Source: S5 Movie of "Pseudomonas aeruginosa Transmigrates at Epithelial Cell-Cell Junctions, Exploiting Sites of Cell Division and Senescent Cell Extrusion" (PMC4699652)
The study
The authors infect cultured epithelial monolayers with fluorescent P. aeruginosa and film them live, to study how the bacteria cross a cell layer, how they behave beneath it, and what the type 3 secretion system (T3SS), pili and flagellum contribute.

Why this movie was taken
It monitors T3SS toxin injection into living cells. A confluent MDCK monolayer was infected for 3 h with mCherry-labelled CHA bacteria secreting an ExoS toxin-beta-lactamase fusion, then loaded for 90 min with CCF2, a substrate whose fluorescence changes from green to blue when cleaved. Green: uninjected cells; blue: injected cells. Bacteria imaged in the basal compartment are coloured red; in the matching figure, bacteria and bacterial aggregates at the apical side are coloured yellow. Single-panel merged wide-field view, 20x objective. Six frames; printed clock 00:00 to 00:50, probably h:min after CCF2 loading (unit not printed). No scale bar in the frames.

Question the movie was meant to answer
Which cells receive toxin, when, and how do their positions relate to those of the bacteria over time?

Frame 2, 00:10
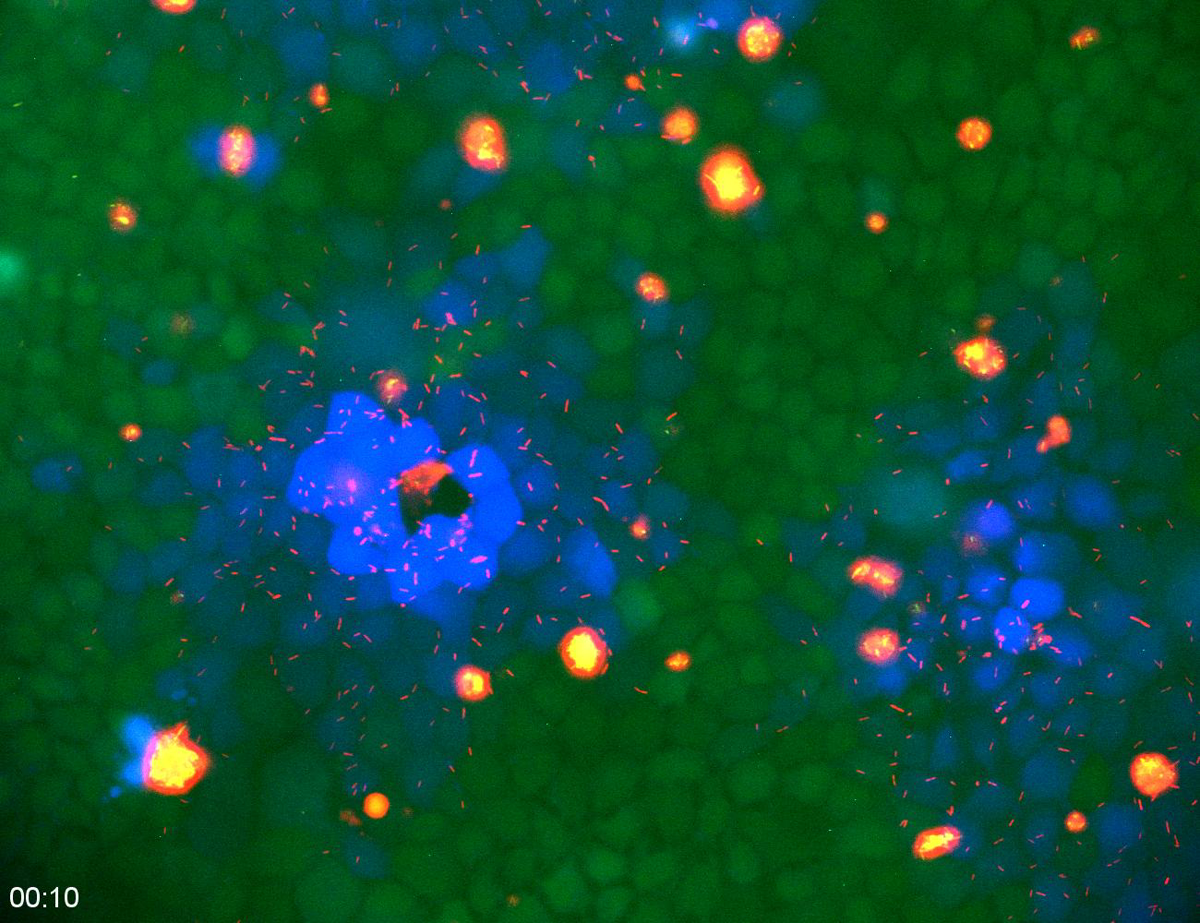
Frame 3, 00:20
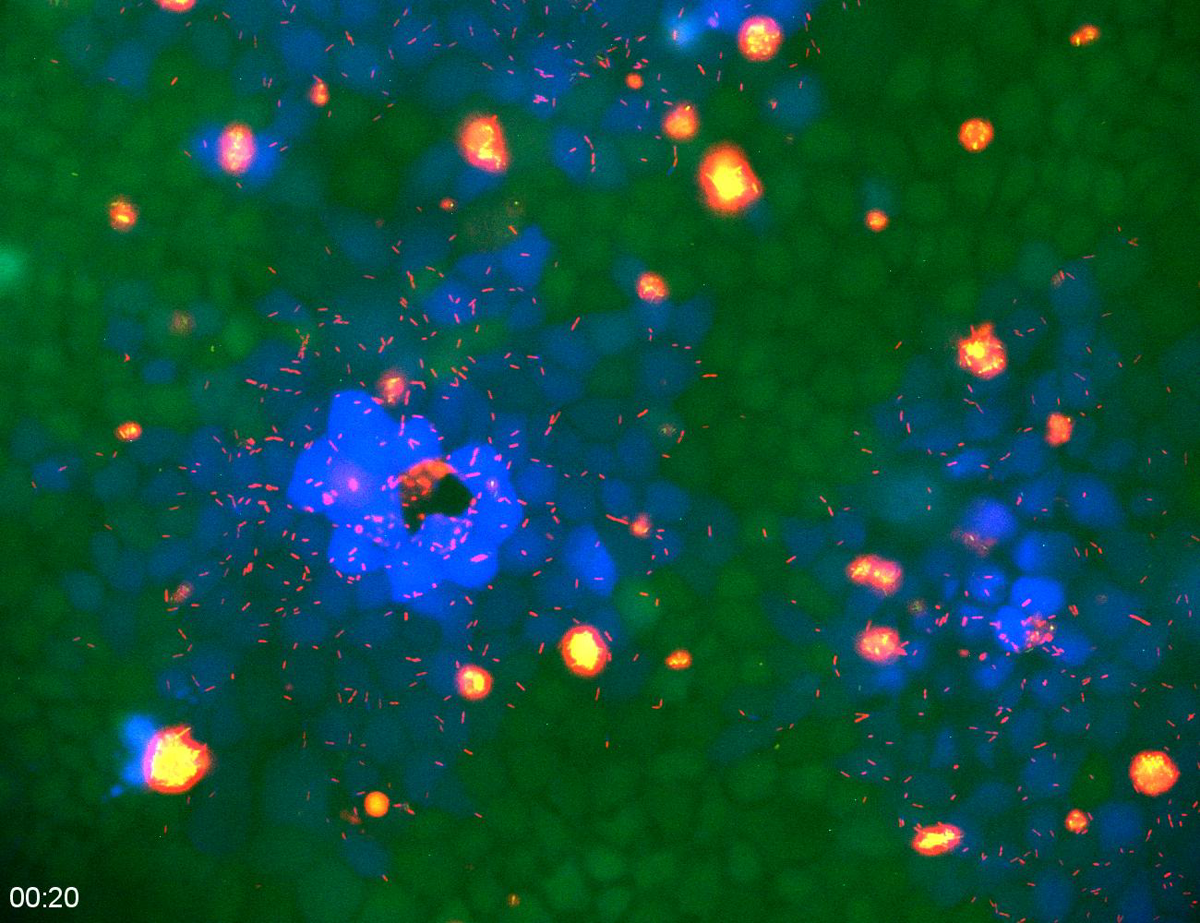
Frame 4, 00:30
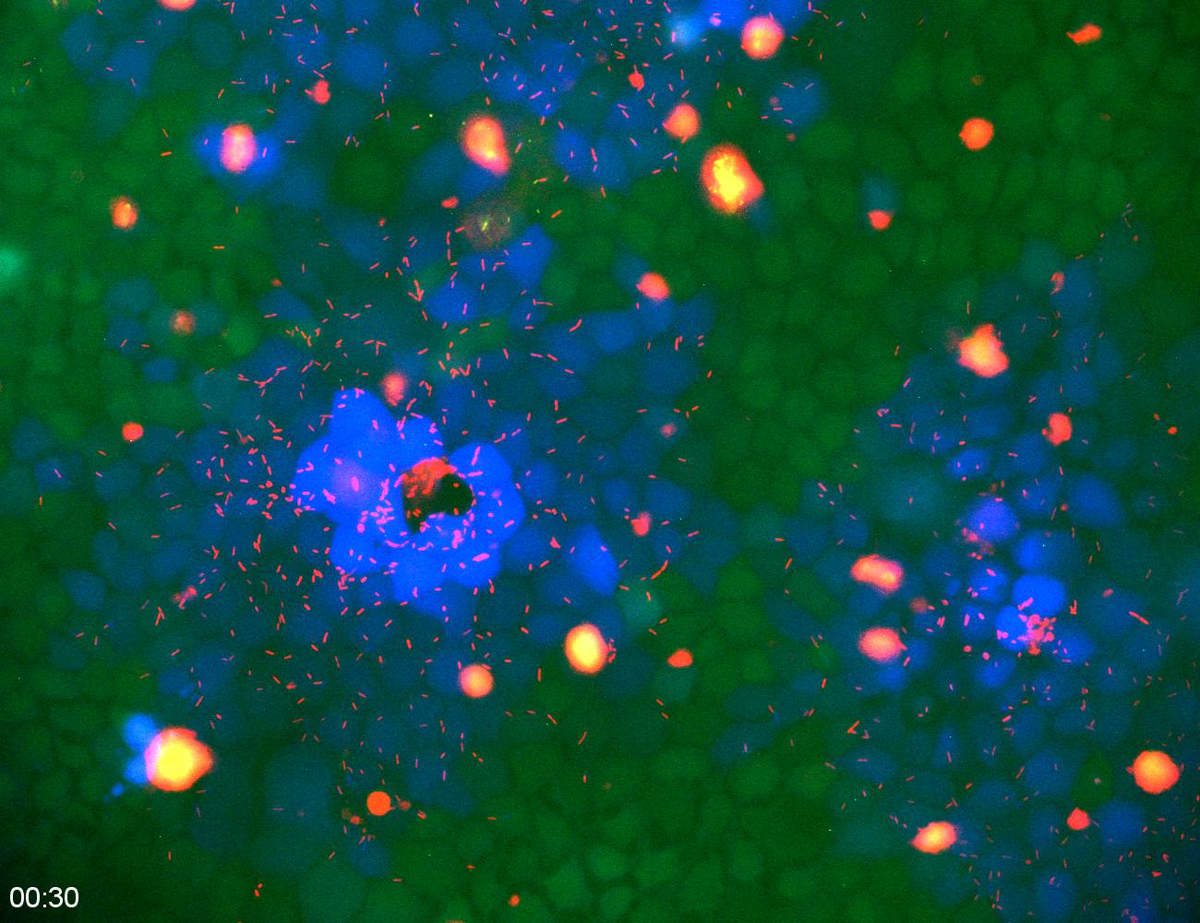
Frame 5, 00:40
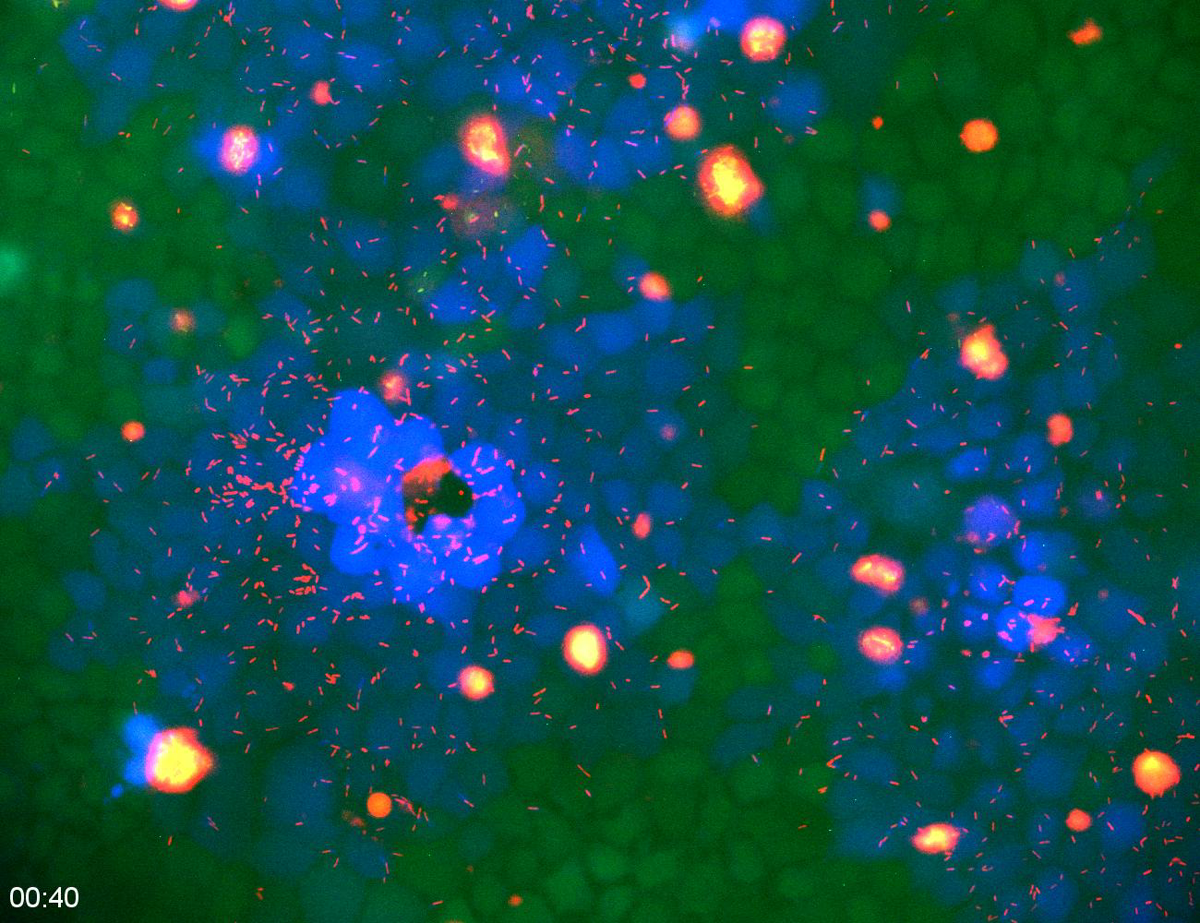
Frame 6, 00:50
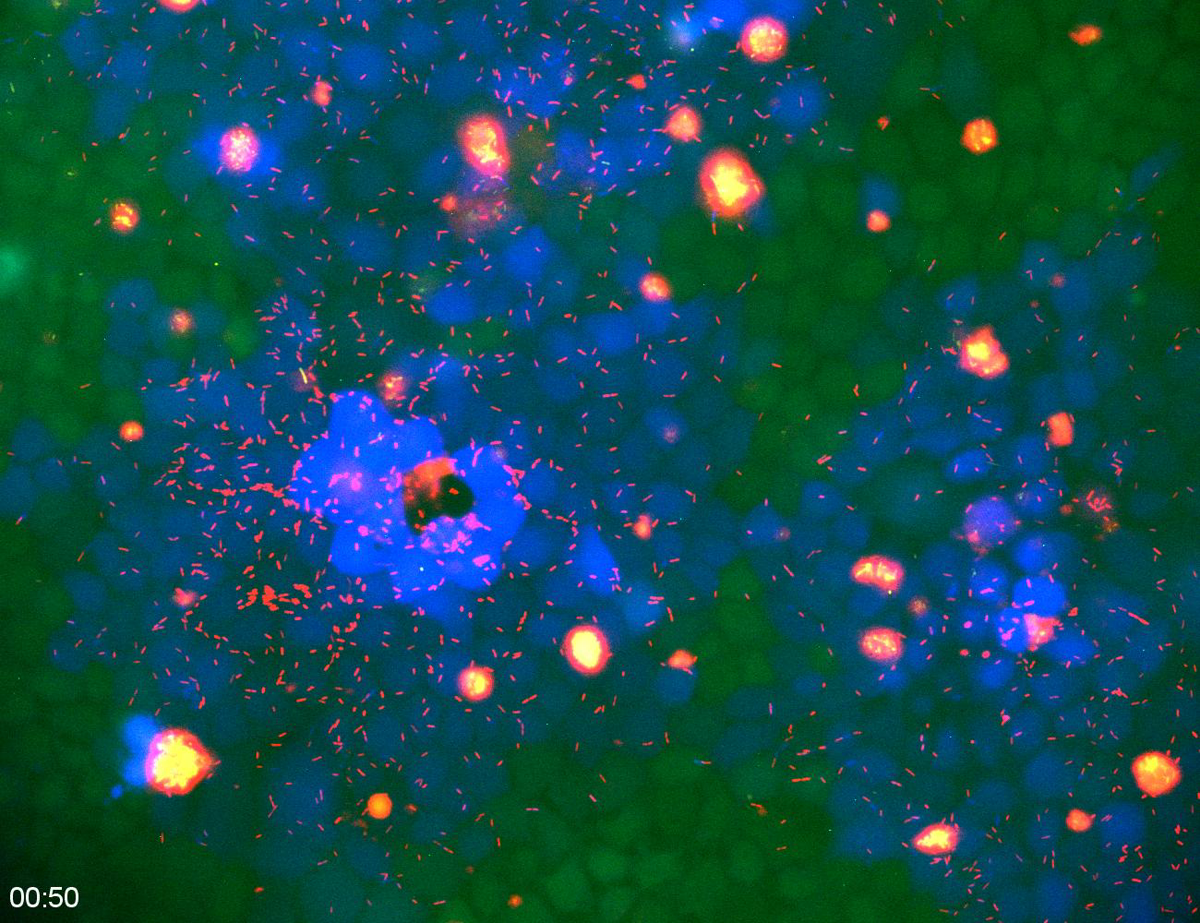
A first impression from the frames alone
An injected cell loses cleaved dye while rods pack onto its position. Seen, as recorded in the notes: one cell's product falls to about half from 00:30 to 00:50 while neighbours keep or gain signal, and rods accumulate over it. Established: a cell with an intact membrane retains most cleaved dye, so loss can mark membrane failure. Inference: injection may turn a cell into a local niche or entry site. The order is uncertain, because rods could gather before or after the failure.

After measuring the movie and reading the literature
One injected cell loses dye as bacteria gather
One toxin-injected cell lost most of its trapped dye within 20 minutes while its neighbours kept theirs, and bacteria gathered over it; at 26 of 27 sampled spots where bacteria packed in the same way the dye did not fall, so packing alone does not explain or predict the loss.

A cell injected with the ExoS-beta-lactamase fusion turns CCF2 blue, and an intact membrane should keep most of that product (established). The claim was that one injected cell beside the compact bacterial mass lost about half its product as rods packed onto it. Three tests it needs cannot be run here: no impermeant dye, no z-stack, no frames between the ten-minute points.

The place is wrong, but one event is real. Bright cells touching the mass stay saturated. The dimming cell lies in the same focus, about 140 pixels away. Its rod-free median blue is 115-120 from 00:10 to 00:30, then 77 and 48 over a background near 35; integrated signal falls 38%, then 62%, while six of six neighbours hold or gain. Of 198 other scorable cell-like spots none fell below 0.87 of its 00:30 value. Changing the red cut-off keeps the result, and rods do not mask blue.

A further test went against the wider idea. Of 27 cell-sized spots newly packed with rods in the same period, only the target lost dye; the other 26 were at 1.01 or more. Six other places with red haze show no comparable loss, and four gain blue. Rod load does not predict dye ratio (r = -0.05). Packing or haze is therefore not a sign of membrane failure, and the pairing in one cell may be chance.

Order is partly settled: no rod is resolved over the cell at 00:30, four rod-like objects at 00:40, at least ten at 00:50. Heavy packing follows much of the loss, but first rods and onset share one interval.

The best reading is membrane failure of this cell, about 65%, inferred. Retraction or extrusion is the main rival: the paper shows retraction starting near this time. Against it, total blue falls and no matching displaced blue appears nearby, though a cell that floated away is possible. Whether bacteria are inside is unknown. Niche and entry site are unsupported.

The paper does not report the event in the text and figures examined; Fig 3C appears to exclude this focus, and the text covers spread of injection. Figs 1, 2, 4, S2 and S3 show other steps. The nearest opened work shows P. aeruginosa migrating to scratch-damaged airway cells as they lose fura-2; binding to dead MDCK cells is also known. What is left as new is a single candidate without mechanical wounding, in an injected cell with basal bacteria.

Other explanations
1. Retraction, rounding or extrusion, without rupture (about 25%). For: blue footprint shrinks in f5; Figs 1E, 3A and S2 show cell retraction rising from about 5 h, near this movie's age (timing inferred from 3 h + 90 min + clock). Against: total wide-field blue falls, no displaced blob, and blurred cell (990,522) keeps its blue (250 to 238). A cell floating wholly away is not excluded.
2. Rods mask or outshine blue (about 3%). Against: rod/adjacent ratio 1.05-1.12; 26 of 27 equally packed spots do not dim.
3. Bleaching, gain or dye export (about 3%). Against: neighbours flat or rising.
4. Haze is out-of-focus or apical bacteria, independent of the dye loss (about 50% for the haze only). For: haze without comparable dye loss at 6 of 6 other sites; apical-tinted clump beside the target in f6.
5. Coincidence: death of this cell and ordinary local crowding (about 30% for the link). For: the other 26 newly packed spots did not need dye loss; r=-0.05.

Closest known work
Nearest: PMC4816407 (passages opened): P. aeruginosa migrates to scratch-wounded airway cells as they lose fura-2 and take up PI; some remain bound. Same: cytosolic dye loss with bacterial gathering. Differs: mechanical wound, bacteria above the layer, PI marker. Left as new: one example without mechanical wounding, in a T3SS-injected MDCK cell with basal bacteria; attraction and rupture untested.
PMC5158079 (passages opened): P. aeruginosa binds apoptotic and necrotic MDCK cells. Differs: extruded or added dead cells on the apical side.
PMC8853526 (passages opened): PI-timed lytic death of cells holding intracellular bacteria; ExoS delays it. Differs: extracellular bacteria killed by antibiotic.
PMC4699652, the source (opened): injection and spread only.
PMC12339937, PMC5263249: listed in a check, not opened. Searches 19, 20, 29, 30, 35, 39 showed no report of cleaved-CCF2 loss with packing.

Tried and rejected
The cell literally beside the compact mass: still saturated. Slow decliners (382,329), ratio 0.87, and (915,494), 0.91: blurred, gradual fading. Hole-edge discs: mixed content, unresolved. Red haze as a sign of rupture: rejected, none of 6 other haze sites shows a comparable loss, including the spreading haze near (485,225), where blue rises 79 to 121. Packing as a general sign of dye loss: rejected, 1 of 27. A check's script stopped on an error after frame 5; rerun as a check.

